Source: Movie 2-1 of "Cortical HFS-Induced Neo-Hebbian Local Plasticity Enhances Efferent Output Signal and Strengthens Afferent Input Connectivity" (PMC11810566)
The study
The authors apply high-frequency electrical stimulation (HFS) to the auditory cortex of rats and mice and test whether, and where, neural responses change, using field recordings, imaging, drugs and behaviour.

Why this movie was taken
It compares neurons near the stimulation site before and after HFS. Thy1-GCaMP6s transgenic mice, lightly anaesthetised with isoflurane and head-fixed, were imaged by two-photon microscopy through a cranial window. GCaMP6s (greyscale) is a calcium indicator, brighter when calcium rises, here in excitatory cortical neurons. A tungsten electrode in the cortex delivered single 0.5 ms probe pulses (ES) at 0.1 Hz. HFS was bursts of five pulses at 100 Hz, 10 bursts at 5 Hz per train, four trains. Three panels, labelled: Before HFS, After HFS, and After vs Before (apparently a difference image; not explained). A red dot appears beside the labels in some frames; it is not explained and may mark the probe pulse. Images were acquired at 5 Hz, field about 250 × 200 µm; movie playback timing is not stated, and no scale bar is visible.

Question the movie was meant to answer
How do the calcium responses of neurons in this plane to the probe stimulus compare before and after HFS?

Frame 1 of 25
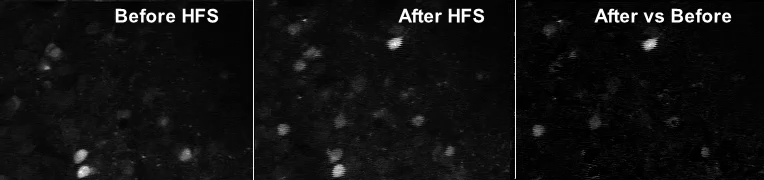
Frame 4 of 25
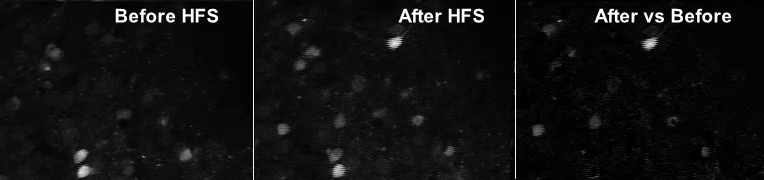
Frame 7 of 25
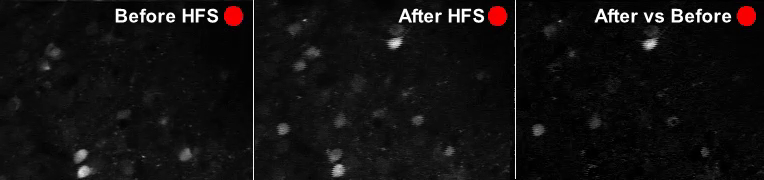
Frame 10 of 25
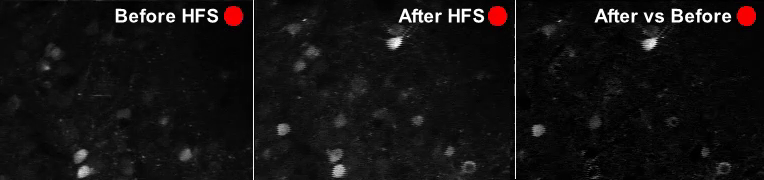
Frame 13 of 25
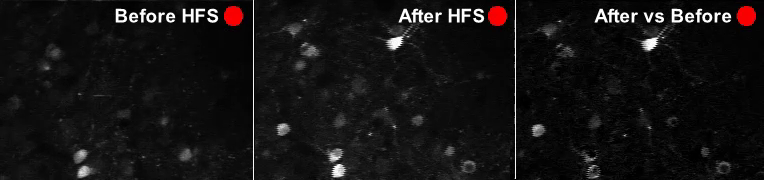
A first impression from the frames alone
The cross-sections of several somata differ between recordings, pointing to a small axial shift. Seen: one mid-right soma is a small spot before HFS and larger after, so the comparison panel shows a persistent ring with a dark centre from frame 1. The upper pair cell is a filled disc before HFS and looks more hollow after, giving a rim or crescent in the comparison. Near the lower right, the bright soma before HFS and the small soma after HFS do not coincide but sit roughly a cell diameter apart, while the close pair and the lower-edge ring cell align well. Inference: the optical section probably cuts some cells at a different depth, so part of the resting gain and loss may be geometry. Real changes in nuclear or cytoplasmic signal, or swelling, could also contribute. A focal offset cannot explain rises within the sequence.

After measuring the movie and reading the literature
Before and after images may differ in depth
At least three of eight checked brain cells look cut at a different level in the before and after recordings, so part of the brightness difference in this movie may come from a small focus shift and not from the stimulation.

The decisive tests, a z-stack match and a structural marker, cannot be run on these files, and there is one imaging field. What follows is inference from shapes.

A two-photon image is a thin slice. Brightness before and after a treatment is comparable only if the same part of each cell is sliced. The first reader suspected otherwise. A systematic check partly supports this: of eight cells that could be compared, three changed cross-section, four did not, and one was ambiguous.

The strongest case is a cell the reader thought well aligned. The lower-edge neuron brightens in both recordings, with centres half a pixel apart. Its rise before HFS fills a triangle with a process; after HFS it is a ring. Centre-to-rim ratio is 1.31-1.76 before and 0.50-0.87 after, in all eight frames measured after each onset. Each recording is measured on its own, so subtraction cannot create the difference. The ratio is sensitive to the measuring centre: over 2 px offsets the medians stay apart (1.52 and 0.64) but the ranges overlap. Two neurons stacked in depth, each active in one recording, cannot be excluded.

The mid-right cell widens from about 6 to 8.5-10 px, and an upper-left cell from 4-6 to about 8 px. The mid-right ring is consistent with subtracting a small spot from a larger disc, although its depth depends on alignment.

Two of the reader's examples weaken. The upper pair cell looks more hollow after HFS, but the change almost vanishes with refitted centres, and its crescent arrives with its response. The lower-right cells are two neighbours, the first already fading before HFS.

Background texture supports a difference in plane: correlation is 0.85-0.91 within the before recording and 0.24-0.68 between recordings, in all 12 tiles. The after recording has a 1.5 px line jitter, but imposing it on the before recording does not lower the correlation. Different activity or the time gap could contribute.

I put a small depth shift at about 75%. Its size and cause are untested. This does not show that potentiation is false: rises within the after recording, such as the upper pair cell going from about 75 to 165 while neighbours stay flat, are not focus changes. It means that baseline differences in this field may mix geometry with physiology. Nothing here speaks to the other mice.

The passages I read describe TurboReg and manual regions but no depth check; Fig. 2B shows the ring cell without comment. Extended Fig. 2-1 was unavailable. Axial displacement as a source of false activity change is known (PMC7318612). This is an ordinary caveat, not a discovery.

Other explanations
1. Activity or resting-calcium differences, including different overlapping cells lit in each recording (about 10%). For: B and A rises of the lower-edge cell could come from two neurons stacked in depth; several cells are bright only in A ((29,128), (140,43), (85,122)). Against: centres agree within half a pixel; the mid-right cell widens at rest and its width is stable over time. Not excluded.

2. Lateral misregistration or scan artefact alone (about 6%). For: 1-2 px residual shift; 1.5 px line jitter in A only; ring depth depends on alignment. Against: the lower-edge shapes are measured inside each recording and survive with or without jitter correction; imposed jitter does not lower texture correlation.

3. Indicator redistribution between nucleus and cytoplasm (about 5%). For: would alter hollowness. Against: does not explain triangle to circle, or a 6 px spot becoming a 9 px disc; filled-to-ring is the opposite of nuclear filling.

4. Swelling after HFS (about 4%). For: two cells wider. Against: four near-unchanged.

Tilt, tissue deformation or electrode movement would be causes of a depth change, not rivals; none was tested.

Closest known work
Nearest, opened: PMC7318612. In vivo two-photon imaging; z shifts of several µm occur, change the intensity of regions of interest and altered conclusions about modulation by running. It notes that most studies do not correct z-motion because somata of about 10 µm change little. Same: uncorrected axial displacement can mimic a change in activity. Differs: synapses in awake mice within one recording; here somata in lightly anaesthetised mice across a before/after pair. Left as new: only that this particular published movie shows signs of it.

Not opened, abstract openings only: PMC9518861, motion artefacts separated with an activity-independent channel; PMC7438060, cross-session field alignment; PMC11068356 and PMC12634044, CCK and HFS plasticity, with nothing on depth matching in the openings.

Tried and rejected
- Lower-right 'displaced' cell as evidence: set aside; two neighbours, one already fading in B.
- Upper-pair hollowing as firm evidence: downgraded; it shrinks from 1.34-1.06 to 1.50-1.46 with refitted centres.
- Upper-pair crescent as present from frame 1: rejected.
- Line jitter as cause of rings or texture drop: rejected by correction and by imposing it on B.
- A general change across all cells: rejected; 3 of 8 changed.
- Exact formula of the comparison panel: close to zero-clipped A minus B (correlation 0.84 on frames 1-5), not recovered exactly (0.57 over individual frames).
- Cells seen only in one recording were not counted for depth shift, because activity explains them equally well.
- Shift size in µm: cannot be measured without a z-stack.

